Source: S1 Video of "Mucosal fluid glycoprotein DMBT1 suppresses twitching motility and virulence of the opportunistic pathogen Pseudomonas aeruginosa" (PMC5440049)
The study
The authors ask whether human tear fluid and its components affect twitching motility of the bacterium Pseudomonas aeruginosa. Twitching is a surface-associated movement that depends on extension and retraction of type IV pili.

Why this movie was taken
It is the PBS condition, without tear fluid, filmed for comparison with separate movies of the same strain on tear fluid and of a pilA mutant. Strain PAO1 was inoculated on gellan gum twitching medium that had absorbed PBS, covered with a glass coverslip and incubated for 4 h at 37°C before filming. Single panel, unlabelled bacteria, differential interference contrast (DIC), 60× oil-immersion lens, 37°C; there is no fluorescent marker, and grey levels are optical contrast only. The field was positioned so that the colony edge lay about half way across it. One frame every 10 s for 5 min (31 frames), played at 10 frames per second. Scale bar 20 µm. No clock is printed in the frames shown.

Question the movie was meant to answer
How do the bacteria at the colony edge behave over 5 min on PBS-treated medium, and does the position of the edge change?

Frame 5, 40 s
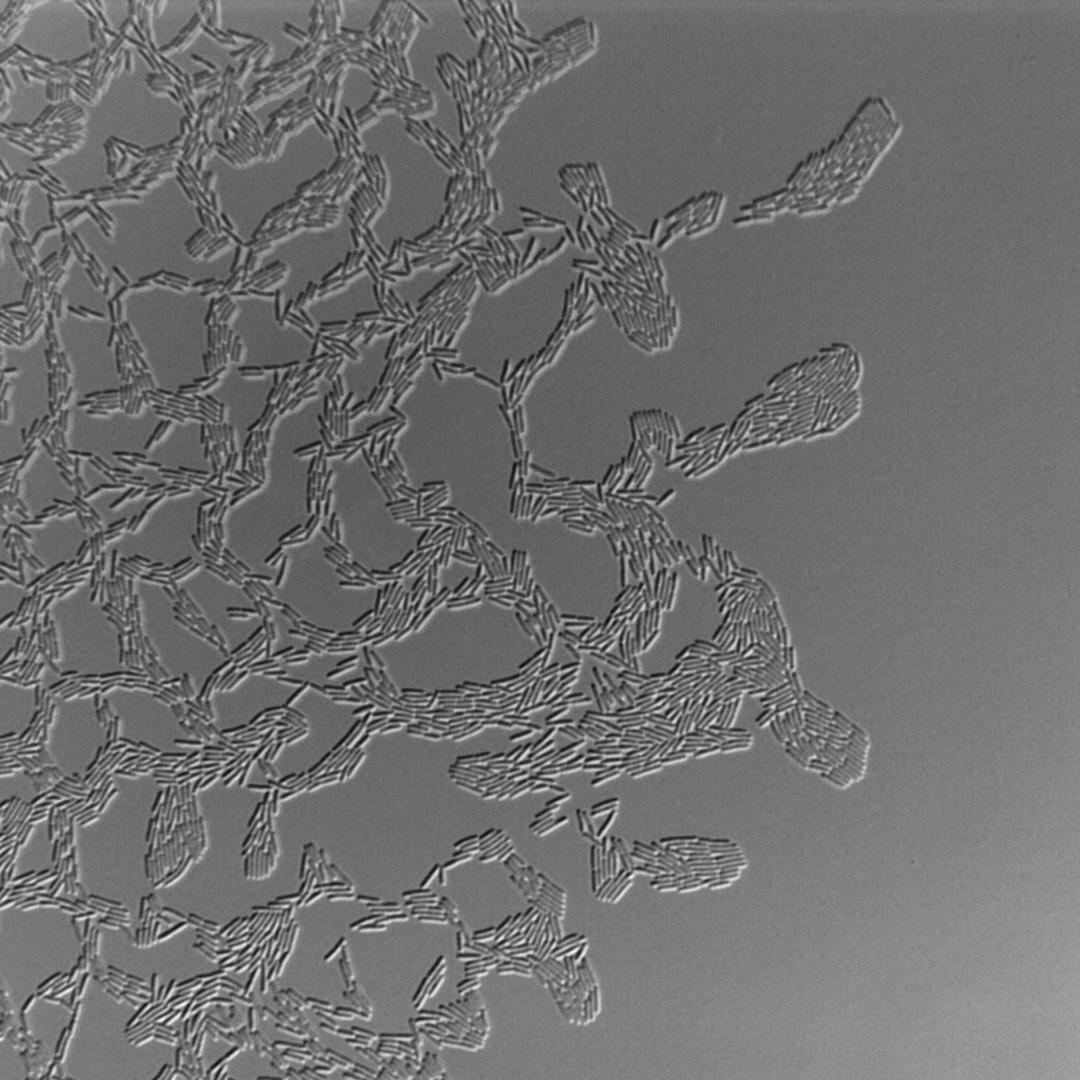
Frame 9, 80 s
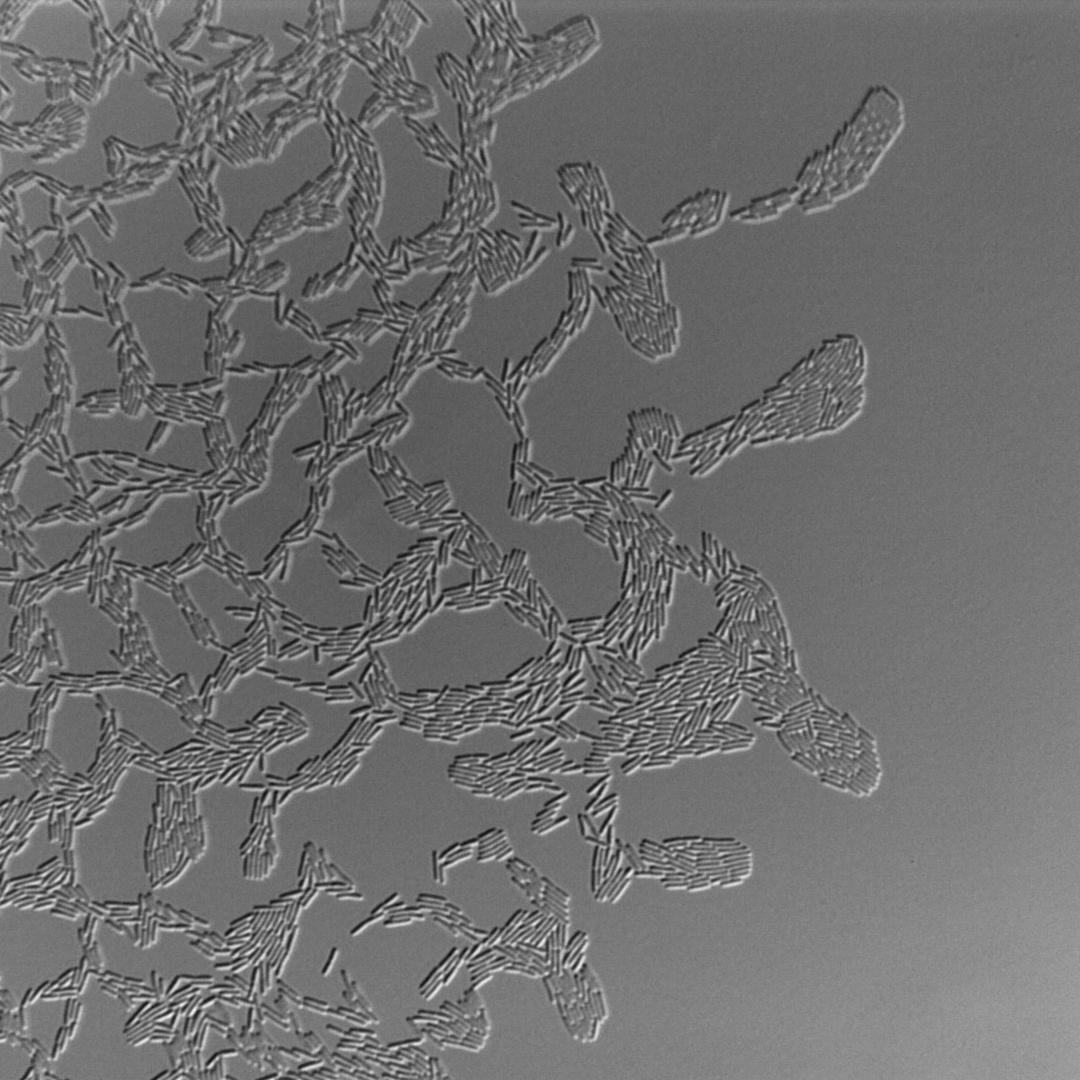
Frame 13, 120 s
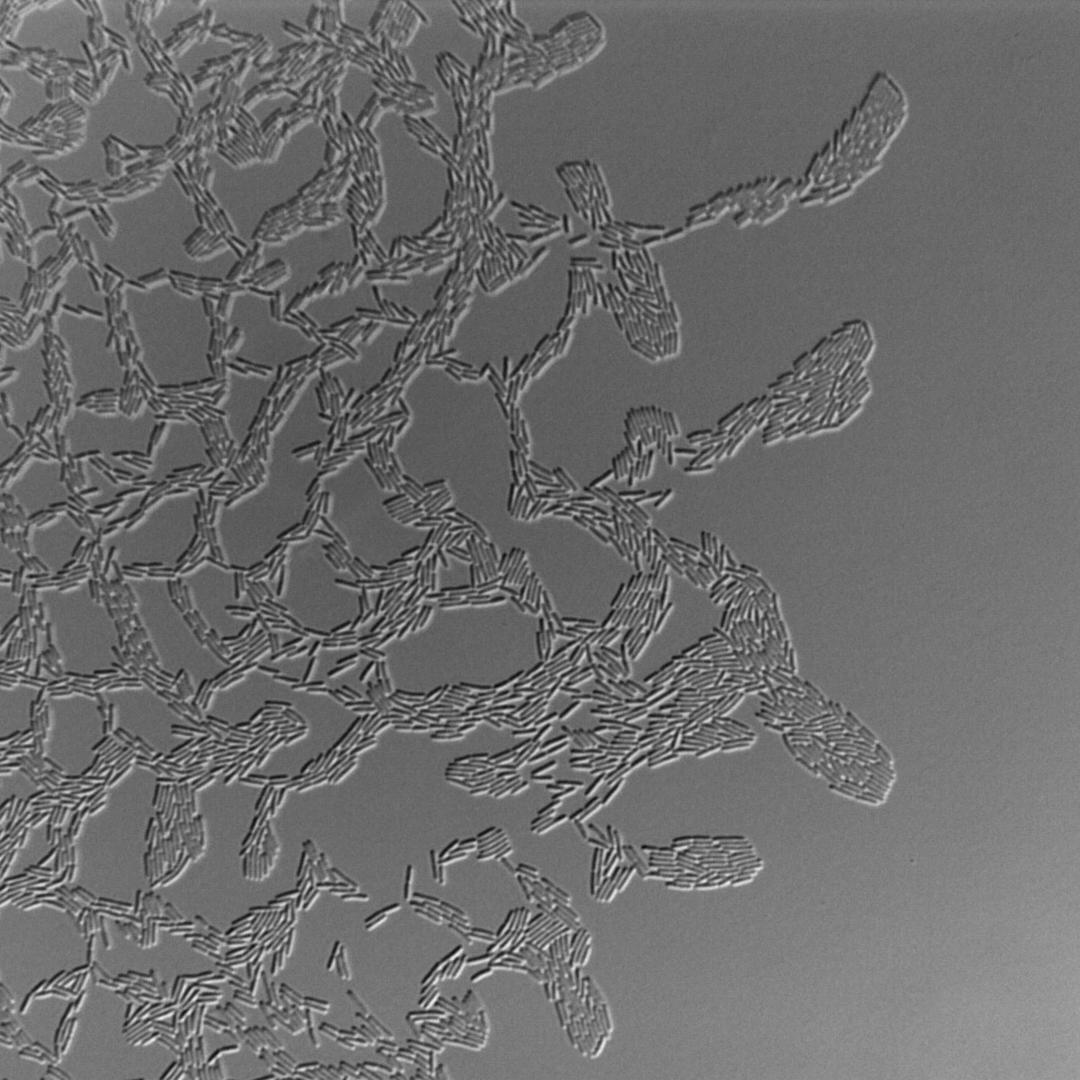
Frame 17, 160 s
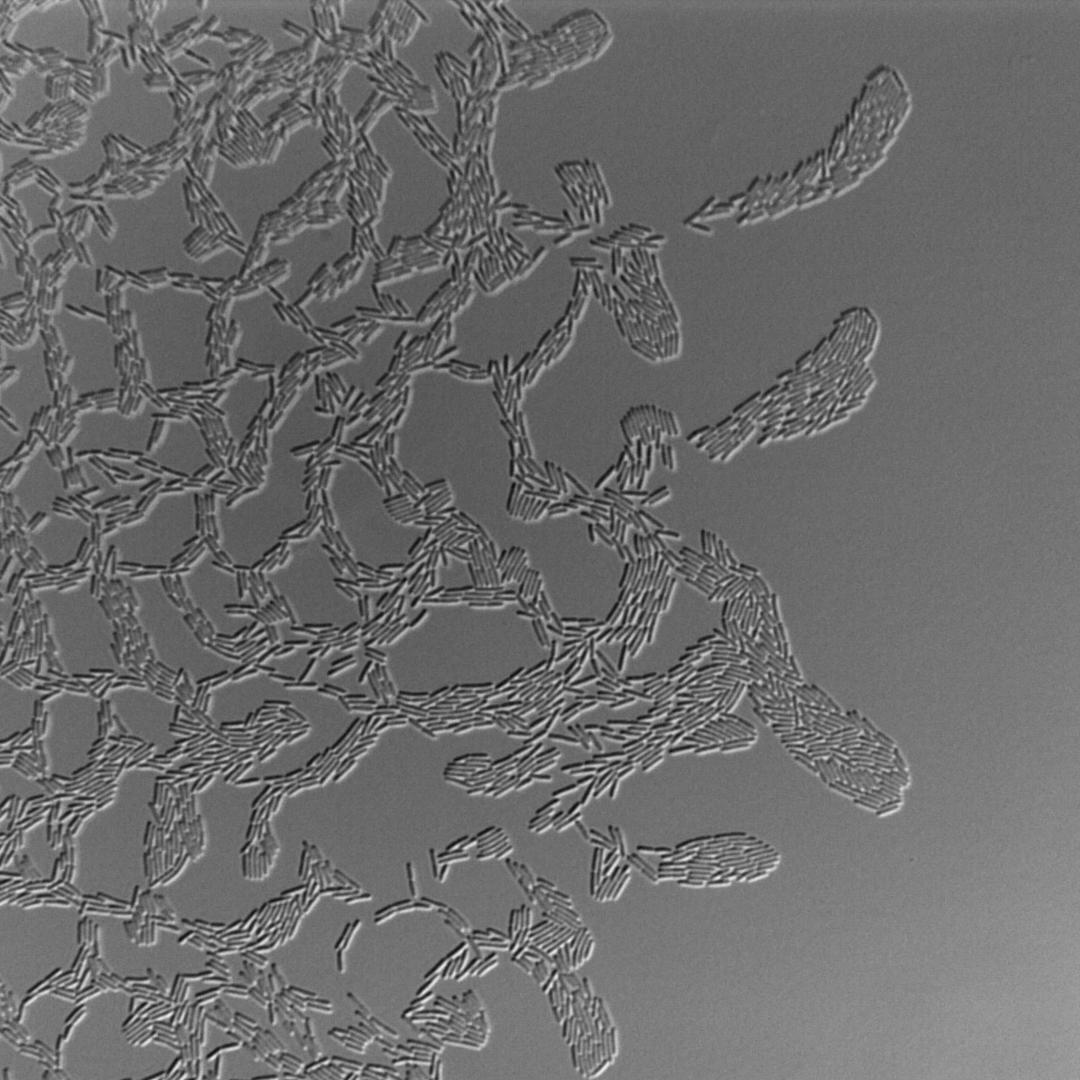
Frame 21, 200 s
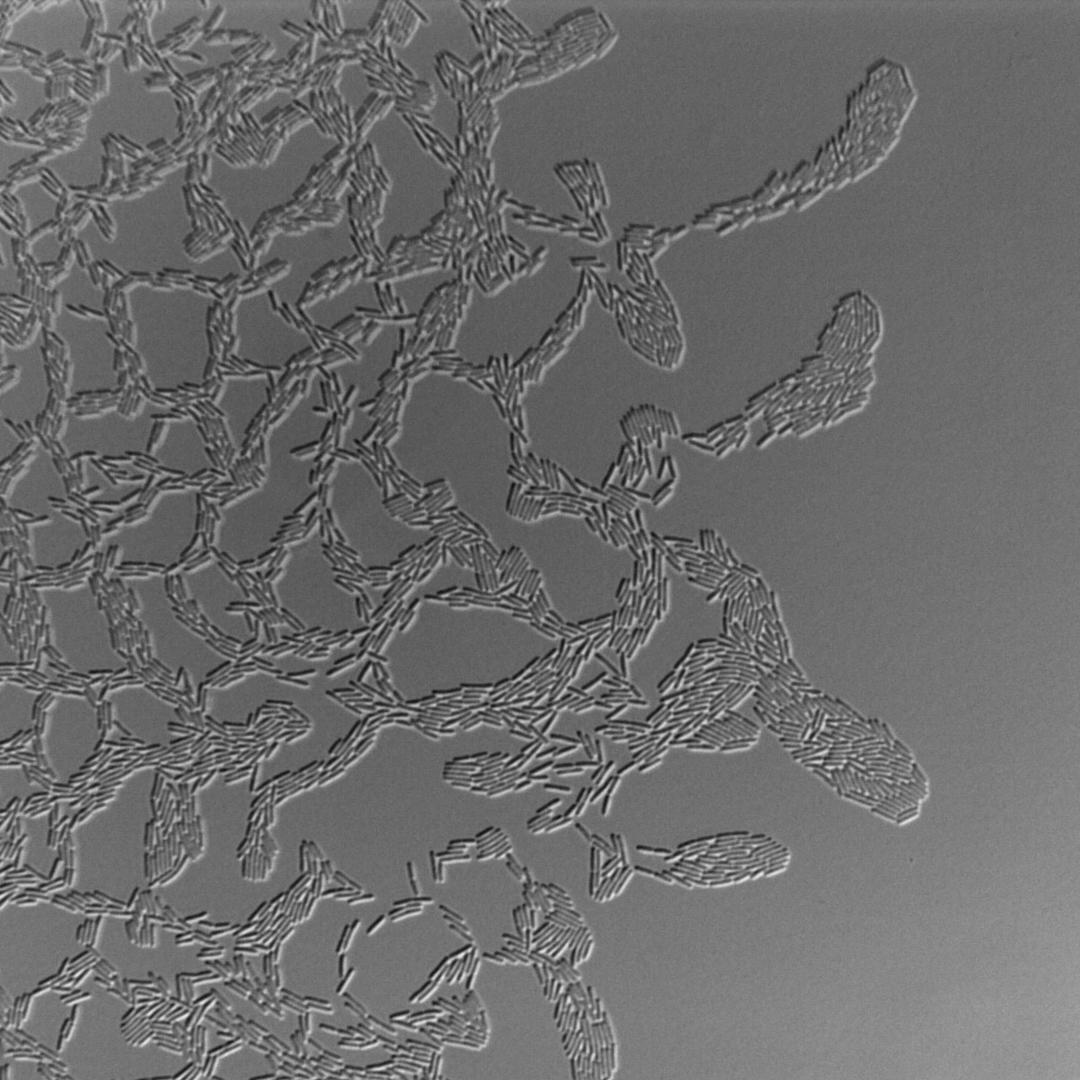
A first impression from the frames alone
The large raft keeps its speed while its area grows more than threefold. Seen: the raft lengthens and broadens into a big blunt tongue, yet after the first 40 s its tip moves at a nearly steady 2.3 to 3.1 µm per 40 s. Growth is far too slow to supply this area in 5 min (established knowledge), so cells must be entering from behind. Inference: constant speed during large growth suggests that pulling force and drag scale together with cell number, or that only a fixed front zone sets the speed.

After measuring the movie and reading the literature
Fed raft triples in area, tip speeds slightly
In one movie, one tongue of bacteria at the colony edge roughly tripled in area in five minutes, mostly because cells streamed in from behind, while its tip advanced at a fairly even, slightly rising speed.

What this movie cannot settle comes first. Whether raft speed is independent of size needs many fed rafts, and what sets the speed needs a cut neck or force measurement. Here there is one strongly growing raft, and its speed-area exponent could lie anywhere from -0.31 to 0.92.

What is seen is sound in outline. The large tongue's area beyond a fixed line rises from 121 to 388 µm2: 3.2-fold over the movie, 2.8-fold over the frames named. Its tip advances 2.2-3.0 µm per 40 s after the first 40 s. That is fairly even but not constant: the fitted speed rises from 2.2 to 3.6 to 4.2 µm/min, and front cells show the same mild rise. Drift is negligible.

The growth is inflow. Cell speed times width at the base matches the measured area gain within about 16% in all six comparisons, whereas division at an assumed 25-30 min doubling would supply about a tenth. Image matching validated on imposed shifts shows the front 10 µm moving together while cells farther back move faster, in 25 of 26, 24 of 30 and 26 of 30 intervals by three versions of the measurement. The size of this difference varies from 0.6 to 1.4 µm/min. Cells crowd in, and the body widens from about 10 to 14 µm. With a fixed base line, large growth at steady speed is partly geometry.

This internal pattern is not general here. The top raft shows it by one method and not another; the middle and bottom rafts do not. My earlier contrast between fed and starved rafts failed its repeat and is withdrawn.

Does the tip need the stream? The upper raft detaches by mask three times and kept moving each time, at 2.76, 1.89 and 1.08 µm/min against 1.00, 1.91 and 1.50 just before. So losing contact did not stop it at once, but it is one raft and the difference is not significant. The bottom raft slowed within minutes of its neck thinning, which speaks for some role of supply. Self-propelled cells whose traction and drag add up remain likeliest; front control and pushing are both still possible.

Tear-treated and pilA colonies advance little but do not test the size claim. The source paper shows this movie in Fig 1 and mean edge velocities in Figs 2 and 3 and S2 Fig, without raft area or flow in what I read. Feeding of leading rafts from trails is already described (PMC4306409). I rate this a modest quantified example of known behaviour.

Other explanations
1. A fixed front zone sets speed. For: the front ~10 µm moves nearly as a plug and the leading width is stable. Against: the front speeds up slightly and covaries with the rear. Not separable here. About 0.25.
2. The stream pushes the tip. For: rear faster than front and covarying in the large raft; the bottom raft slowed from 3.2 to 1.8 to 0.96 µm/min after its neck thinned. Against: the top raft kept moving in 3 of 3 detachments, and the bottom raft was fastest while thinning (frames 13-19). About 0.2.
3. Growth by division: about a tenth of the gain under the assumed doubling time. About 0.03 as main cause.
4. Drift, focus or mask artefact: drift 0.4 µm at most; the neighbouring finger contaminates the zero line, so 30 and 60 px lines were used; frame 1 is slightly defocused. About 0.02.
5. A furrow in the gel guides the raft: not visible in DIC, may co-exist.

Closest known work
PMC4306409 (passages opened) is nearest: same gellan interstitial setting, rafts at the edge fed by a trail network, extracellular DNA proposed to keep "a consistent supply of cells to the leading edge" and to glue rafts. Same: inflow feeds leading rafts. Left as new: a measured area balance and front-rear speed difference for one raft; no tip speed against area in the passages read.
PMC5253354 (passages opened): leading rafts needed to enter new territory, furrows steer them; no speed-size test there.
PMC4355966 (passages opened): rafts, lattice, very large rafts with ATP; no speed-size test there.
PMC4881031 (passages opened): Myxococcus leading rafts by type IV pili, isolated cells faster near a neighbour; different species.
PMC11868832 (passages opened): pilU and colony edges; not raft size.
PMC7330051 (abstract opening only): simulated collective twitching; not opened.
PMC3710876 (Gloag 2013, recalled as a primary source) was not in the open collection and could contain raft tracking that I could not check.

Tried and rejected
Withdrawn from my first draft: that a starved raft (bottom) has its rear lagging its front. A check gave -0.86 ± 0.31 (3 of 19 intervals), but its front speed of 3.39 in frames 21-31 contradicted the slow tip; a stricter median repeat gave -0.14 ± 0.14, 11 of 27.
Also withdrawn: the top raft moving faster when detached (2.1 against 1.4 µm/min), p = 0.10 by circular shift and not seen in time-matched comparisons.
Rear-leads-front lag: 0.62 against 0.28 in a check, but peak at zero lag; not claimed.
Area beyond line zero and maximum width: contaminated by the neighbouring finger.
A speed-area fit across the four rafts: not made, since area, identity and feeding are confounded.
S2 colony area: mask failed at the first threshold, redone.
A check returned no output; its tests were rerun in checks.
Single cells were not tracked through the base.

